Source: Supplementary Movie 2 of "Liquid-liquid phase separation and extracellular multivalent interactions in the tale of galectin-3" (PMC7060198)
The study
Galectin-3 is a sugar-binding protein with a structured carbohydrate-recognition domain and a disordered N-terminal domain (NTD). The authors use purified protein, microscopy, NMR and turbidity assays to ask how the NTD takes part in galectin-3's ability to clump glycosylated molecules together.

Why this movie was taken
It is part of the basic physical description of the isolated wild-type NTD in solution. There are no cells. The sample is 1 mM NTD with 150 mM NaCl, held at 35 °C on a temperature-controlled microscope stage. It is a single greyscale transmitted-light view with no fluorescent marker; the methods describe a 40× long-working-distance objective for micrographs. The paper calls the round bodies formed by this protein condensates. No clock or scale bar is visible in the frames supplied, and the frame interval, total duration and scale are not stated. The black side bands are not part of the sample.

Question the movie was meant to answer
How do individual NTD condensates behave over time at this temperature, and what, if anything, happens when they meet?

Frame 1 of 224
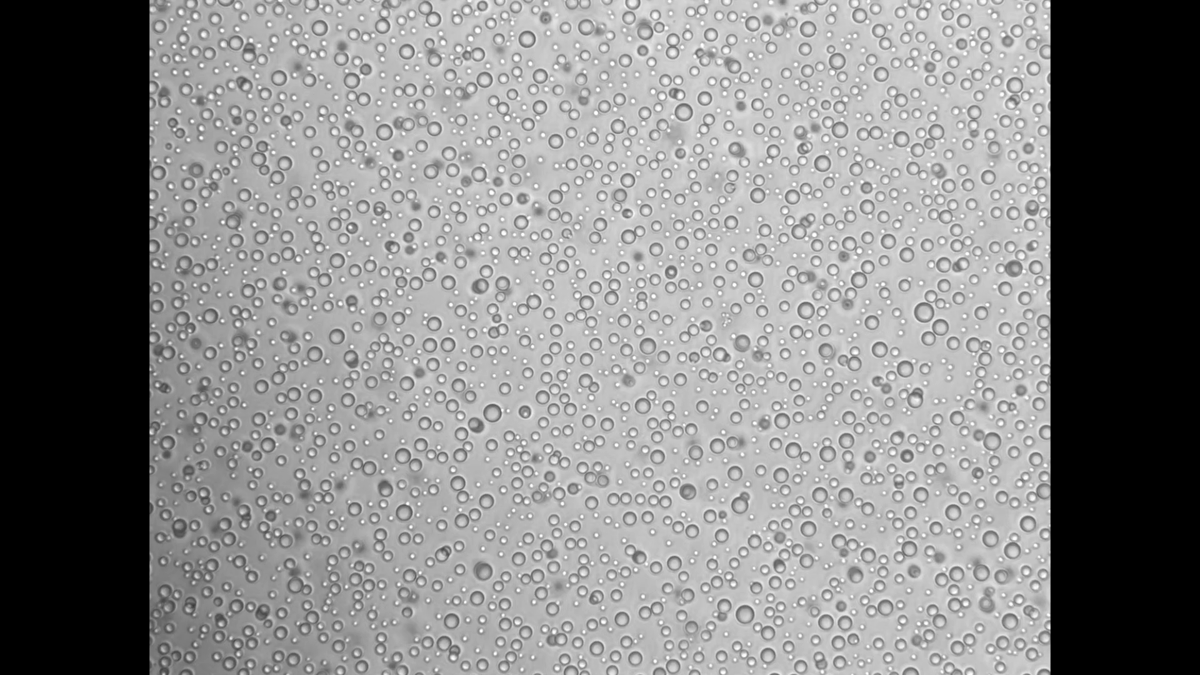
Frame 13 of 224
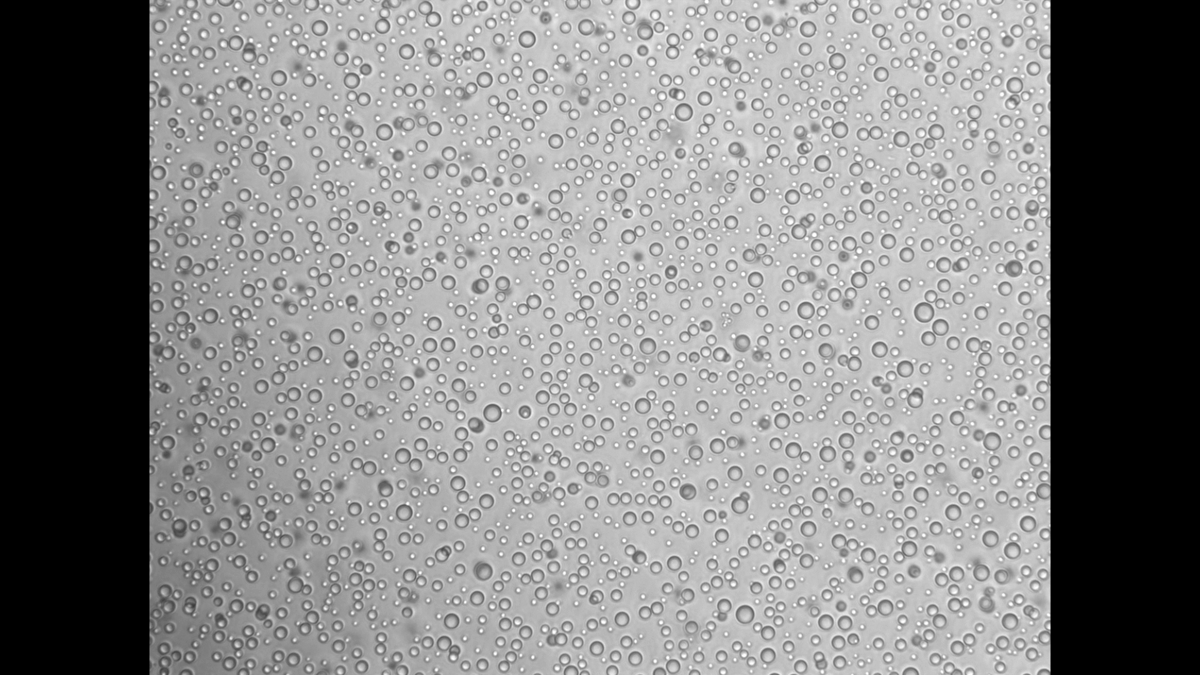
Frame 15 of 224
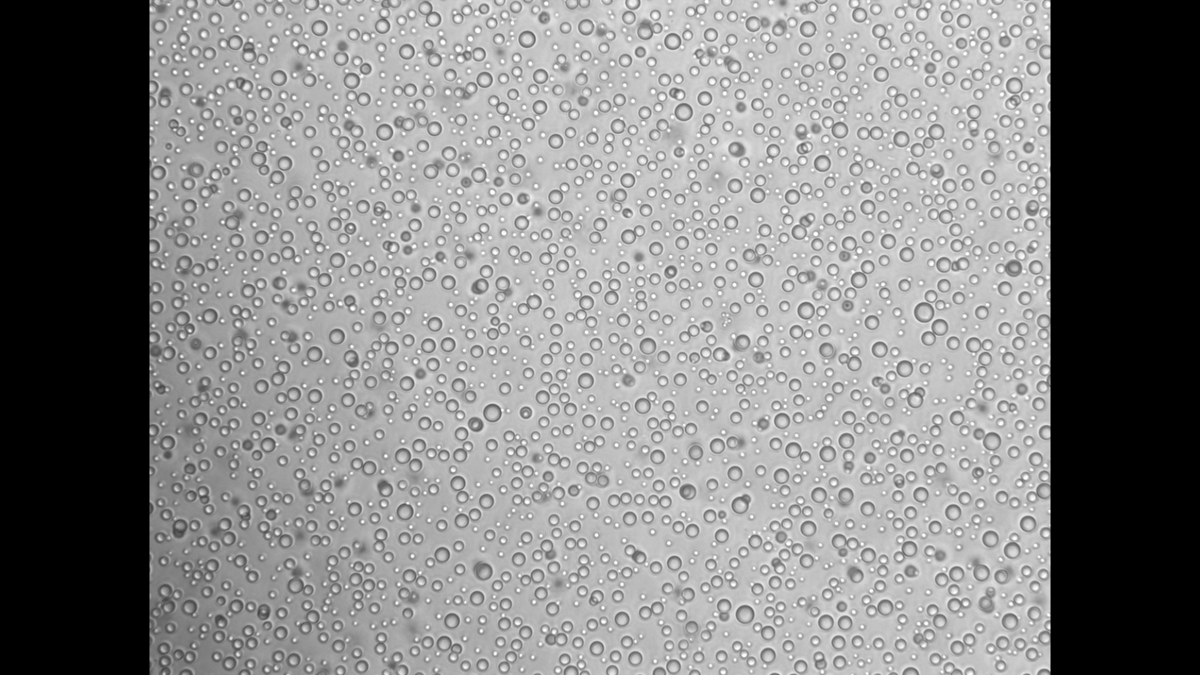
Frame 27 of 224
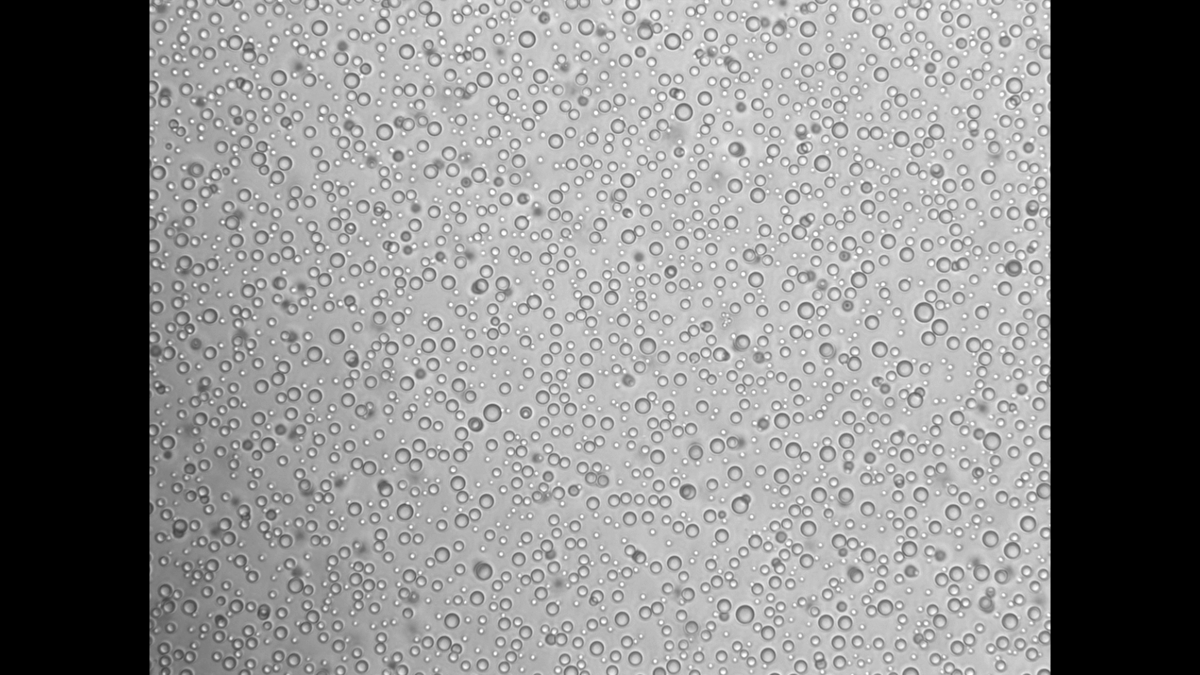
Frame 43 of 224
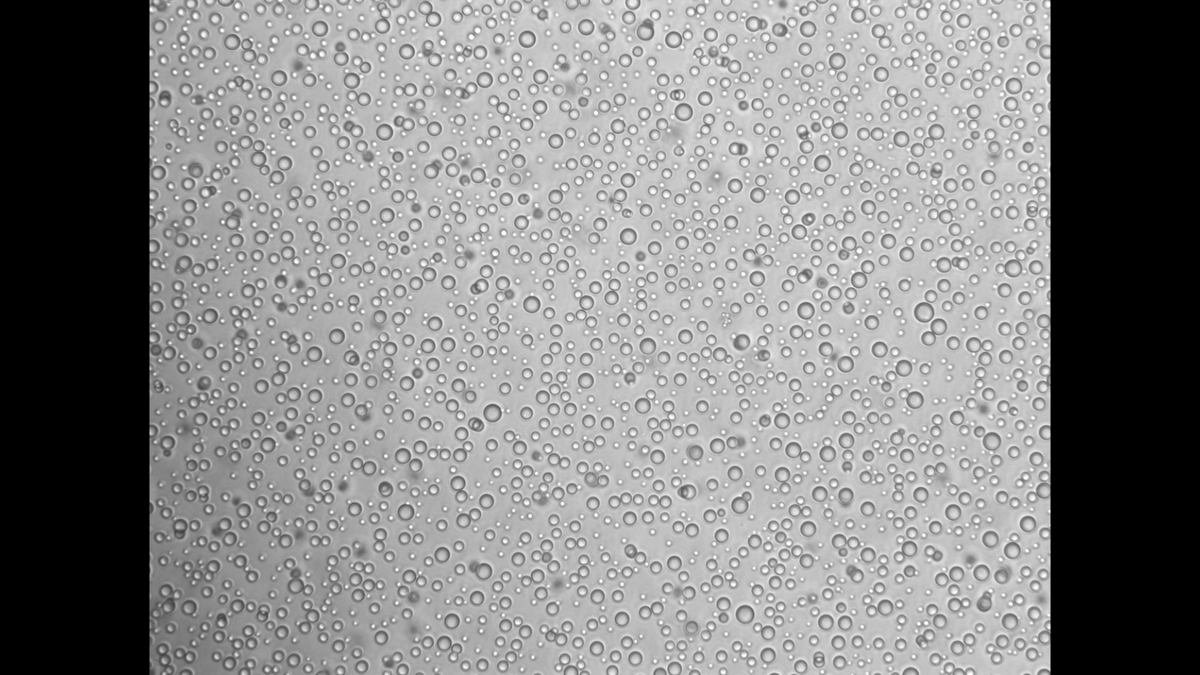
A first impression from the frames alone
Touching N-terminal domain condensates wait very different times before fusing, yet rounding is too fast to record. In the frames, many touching pairs merge between one real image and the next, while others stay two round bodies to the end; the earlier count was at least 39 of 87 pairs touching at frame 1. No neck, dumbbell or slowly rounding product is recorded. A gel or viscous liquid would show slow necks, so the slow step appears to come before coalescence. Inference: a draining film, surface charge, an ordered or protein-poor interface, or weak pinning to glass may act as a barrier. For a lectin tail this matters, because condensed tails could hold partners close without immediately mixing. A difference in height could mimic some of these waits.

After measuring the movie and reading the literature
Neighbouring protein droplets wait unevenly before fusing
Side-by-side droplets of the galectin-3 tail may wait many images or the whole movie before fusing and are then round by the next image; per image, pairs with both droplets still fused less often (5 of 197) than pairs with at least one moving (32 of 217), but the cause of the wait was not tested.

Three things cannot be tested with this movie: whether neighbouring drops truly touch, how long a wait lasts in seconds, and whether a neck forms and vanishes between images. The file has 224 frames but only 16 distinct images.

The observation stands. Of 57 close pairs picked at the first image without regard to outcome, 36 had both drops tracked to the end, while others fused after anything from one to about fourteen images. All 69 fusions found automatically gave a drop as round as isolated ones by the next image; the detector favours round products, but no neck appeared in 40 events viewed or in the blind strips.

The interpretation, a slow step before coalescence, is only partly supported, because much of the delay need not lie at the drop interface. About 60% of 1,109 fully tracked drops do not move, while a minority diffuses. Among near-touching pairs, fusion per pair-image was 5/197 when neither drop had moved and 32/217 when at least one had. Counting each pair once, 5 of 34 against 34 of 89 fused (p=0.016). The fall of fusion with contact age was seen in still pairs of larger drops (3/10, then 0/7 and 0/28) more than in moving ones (10/40, 3/22, 6/33). I infer that still drops are stuck to the floor with gaps too small to see, and that moving drops close the gap and drain the film. Sticking and drainage are untested.

Several results go against this reading. In larger drops counted once per pair, the effect is not significant (4 of 15 against 23 of 58, p=0.55). Pairs with both drops moving fused in only 4/52 pair-images. Most pairs with a moving partner, 55 of 89, were never seen to fuse. Four rotating pairs stayed close and unfused to the end, though one overlaps in projection and 7 of 19 rotating pairs did fuse. Height explains some waits, but a dark defocused drop preceded only 6 of 53 fusions.

In Movie 1, 33 near-touching pairs also persisted during cooling; Movie 3 is not testable.

The paper cites fusion as evidence of a liquid, and Fig. 2b shows two drops overlapping for several panels and then one round body. Supplementary Figs 1 and 2 show no fusion series. Arrested fusion is known in simulation and charge protection has been proposed. What is left as new is a count of waits and a tentative link to motion. Confocal stacks on non-stick glass would decide.

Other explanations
1. A specific NTD interface barrier (charge, ordered or protein-poor skin). For: 55 of 89 pairs with a moving partner not seen to fuse (many censored), and 3-4 rotating unfused pairs. Against: still pairs hold most long waits; 15 of 70 contact pairs later separated by >2 px, so firm contact is doubtful; no age decline with a moving partner beyond 10/40, 3/22, 6/33. About 12%.
2. Solvent-film drainage alone, without pinning. For: strong gap dependence. Against: does not by itself explain the mobility effect. About 15%.
3. Height illusion alone. For: visible stacked drops that come into focus and then fuse. Against: most waiting pairs in the blind strips are equally sharp, and only 6 of 53 fusions had a dark defocused drop nearby in the preceding five images, against 13 of 300 control drops (strict threshold). About 10%.
4. Gel or very viscous drops. Against: 69 of 69 round products (biased); FRAP recovery over tens of seconds (Fig. 2c). About 3%.
5. Held-frame artefact. Real, hides the fusion step, cannot make distinct images disagree about waits.

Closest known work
Nearest opened: PMC7060198 (source, passages): same fusions and, in Fig. 2b, visible waits. New here: counts of waits, gap dependence and dependence on motion.
PMC11788481 (passages): simulated condensates in contact that fail to fuse through slow sticker exchange or high density. Same theme; no experiment on galectin, no glass.
PMC11053090 (passages): condensate surface charge, and the suggestion that higher zeta potential protects against fusion; not galectin-3.
PMC11538691 and PMC12979664 (keyword-searched): later galectin papers; no drop-fusion passage found.
Search results only, not opened: PMC8316449 (size-conserved multidroplet states), PMC8514506 (fusion speed once begun), PMC8924231 (maturation against coalescence).

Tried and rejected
Pile-up of pairs at contact: none. Radial against tangential motion as a sign of sticking: radial steps modestly smaller in close moving pairs (0.22-0.26 against about 0.38 px), but 0.48 px at gap 0.25-0.5, so inconsistent. Edge calibration by volume conservation: product volume ratio 0.90 at zero offset, so absolute gaps are not calibrated and the rims may not be true edges. Size trend (2/138 for the smallest pairs) set aside: the detector misses small additions and small drops can tuck under larger ones. Pair-level mobility test in larger drops: not significant. My earlier idea that many waits are stacked drops: cut to some, since the automatic count gave 6 of 53. Gap opening in cooling Movie 1: radii change with focus, not usable. Checks failed or printed nothing and were redone.

